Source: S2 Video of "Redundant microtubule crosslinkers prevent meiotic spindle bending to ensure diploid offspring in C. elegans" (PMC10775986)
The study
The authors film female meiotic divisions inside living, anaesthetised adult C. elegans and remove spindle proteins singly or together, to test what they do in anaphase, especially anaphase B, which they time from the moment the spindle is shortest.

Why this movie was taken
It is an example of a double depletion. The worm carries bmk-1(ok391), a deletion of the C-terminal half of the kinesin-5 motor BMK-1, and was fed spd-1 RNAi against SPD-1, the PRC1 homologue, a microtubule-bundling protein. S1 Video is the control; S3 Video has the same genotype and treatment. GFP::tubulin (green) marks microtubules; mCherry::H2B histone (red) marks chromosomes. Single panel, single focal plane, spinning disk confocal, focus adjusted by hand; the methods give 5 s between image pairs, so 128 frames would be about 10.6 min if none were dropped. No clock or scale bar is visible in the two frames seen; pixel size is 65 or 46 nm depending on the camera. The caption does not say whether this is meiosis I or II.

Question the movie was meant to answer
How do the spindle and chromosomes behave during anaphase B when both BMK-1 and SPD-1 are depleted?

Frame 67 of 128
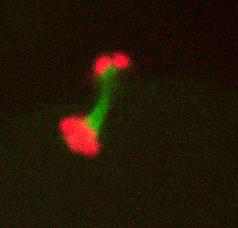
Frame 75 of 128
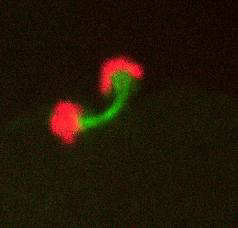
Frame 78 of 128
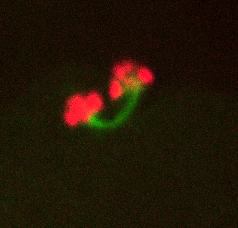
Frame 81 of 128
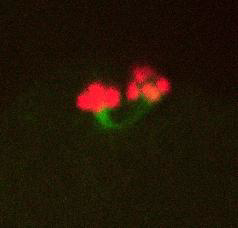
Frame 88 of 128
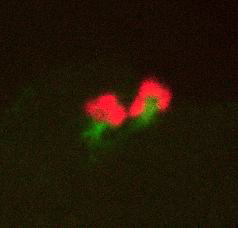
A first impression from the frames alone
The late-anaphase midzone folds into a U without clear shortening. Frames show a narrow GFP::tubulin cable that is slightly curved at 66-67, strongly bent at 75 and U-shaped at 78-81. The chromosome sets approach while the traced cable length stays about the same. Shortening by disassembly or sliding back should leave a shorter, straighter cable, so folding is the better reading. According to the earlier notes, the control midzone stays broad and nearly straight. Inference: without SPD-1 and full-length BMK-1, few crosslinks couple the microtubules, so the bundle has low bending stiffness. It then buckles when it keeps pushing against confined ends, or when cytoplasm or cortex pushes the inner set. Coalescence into one thin cable would itself lower stiffness.

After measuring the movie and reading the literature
Weakened egg spindle folds into a U
In one worm egg depleted of two proteins that tie spindle fibres together, the fibre bundle between the separating chromosomes folded into a U with no net shortening, bringing both chromosome sets near the cell surface, as the source paper already reports.

Some tests could not be run: no movie here has a membrane or myosin marker, a laser cut or photobleaching, and all are single focal planes. Force, stiffness and 3D length are therefore untested.

What is seen, in 1 of 1 embryo: after the midzone narrows to one cable, it goes from straight (frames 58-62) to a U (frames 78-82). Between chromosome centres, contour/chord rises from about 1.0 to 1.84. That overstates the fold, because the path crosses the chromosomes. On free cable alone the ratio reaches 1.36-1.43. Its length goes 58, 71, 59 pixels at frames 66, 76, 82: no net shortening, but about 17% lost from the peak as the U closes. Folding therefore explains the approach better than shortening, which may contribute late.

In the other movies the U appears in 0 of 4. The second movie of this genotype shows the chromosome sets coming back together with splayed bundles, not a U. The paper's larger sample agrees that outcomes vary: by eye from Fig 2F, about 8 of 13 bent, 5 of 13 broke, and 0 of 10 controls bent.

For the cause, the first reader proposed weak crosslinking, with the force coming from self-pushing, the cortex, or thinning. The paper supports weak crosslinking and shows that depleting myosin reduces bending. The 1 myosin-depleted movie has a longer, similarly thin, straight cable, so thinning is not enough. That movie differs in spd-1 allele and temperature, and a softer cortex could also relieve compression, so self-buckling is unlikely but not excluded; free cable length does rise as bending begins. Cortical pushing and dynein pulling cannot be separated here.

All of this is the source paper's headline. Its title names spindle bending, Fig 2C appears to be this sequence, Fig 2F scores it, and Methods traced the contour. Figs 1, 8 and 9 add velocities and elongation models only. The nearest other paper opened, PMC4557309, shows mitotic midzones breaking without SPD-1.

One detail is unsettled in print. The Discussion says bending precedes membrane invagination; a reviewer called this unclear, and no marker was added. Here the cortex flattens beside the spindle by frames 58-62, before visible bending at 66-68. But a similar retreat occurs in the 1 control measured, whose spindle stays straight, as expected if it is ordinary polar body formation. It is weak evidence about order and none about cause.

Verdict: observation confirmed in one embryo, mechanism partly supported, already in the source paper.

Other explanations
1) Self-buckling by the cable's own push against confined ends. For: free cable grows 58 to 71 px between frames 66 and 75-76 while it bends, and these spindles elongate fast. Against: the 1 of 1 myosin-depleted cable is longer, similarly thin and straight; but softer confinement there would also relieve compression, so this is not excluded. About 20% as a main contributor. 2) Thinning into one cable is itself enough. Against: S4 thins to 10-14 px and stays straight (1 of 1). Under 5% as sufficient cause. 3) Dynein pulls both poles to the cortex, myosin only keeping it rigid: the authors' Discussion proposal. Not separable here from cortical pushing; lies within the best explanation, about 40%. 4) Disassembly or sliding back. Against as cause of the fold: no net shortening over frames 66-82. For as a late contribution: about 17% fall from the peak. Under 5% as sole cause, about 30% as a late contributor. 5) Projection, focus or whole-embryo motion. Refocusing occurs at frames 62-75 and could hide length, but the U is sharp in one plane at frames 75-81 and translation cannot change the ratio. Under 3% for the fold.

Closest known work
PMC10775986 (opened): the source paper, same movie, same finding and crosslinking explanation. What is left as new is only per-embryo contour against chord numbers and an unsettled cortex-before-bend order in 1 embryo. Nearest other paper, PMC4557309 (opened, passages): the C. elegans mitotic midzone breaks under tension without SPD-1; same idea of mechanical resilience from bundlers, but breakage in mitosis, not folding in meiosis, and BMK-1 loss alone recovers. PMC7571700 (opened, passages): the polar body ring ingresses past one chromosome set in utero, so early cortical change is expected; no folded midzone in passages read. PMC10569601 (opened, passages): actomyosin tension against cortical microtubule stiffness; concerns the cortex, not the spindle. PMC8098747 (abstract only): human EG5/PRC1/KIF4A redundancy in elongation.

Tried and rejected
Duplicate frames and saturation as the cause. The centroid-to-centroid ratio 1.84 as the size of the fold: replaced by 1.36-1.43 for free cable. Strictly constant length: rejected, it rises then falls about 17%. Turn angles about 30 deg at frames 44-52 are end wander in a broad midzone, not bending. S3 as a clean U repeat: not seen. Cortical retreat as specific to the mutant: rejected, control edge beside the spindle moves from x 63 to 114 (rows 165-180, frames 56-74) against 111 to 135 far away, about 27 px net of shared motion; control bands touching the spindle are noisy. The edge method is also unreliable in the main movie where spindle GFP enters the band (x 65-80) and on the left after frame 71.

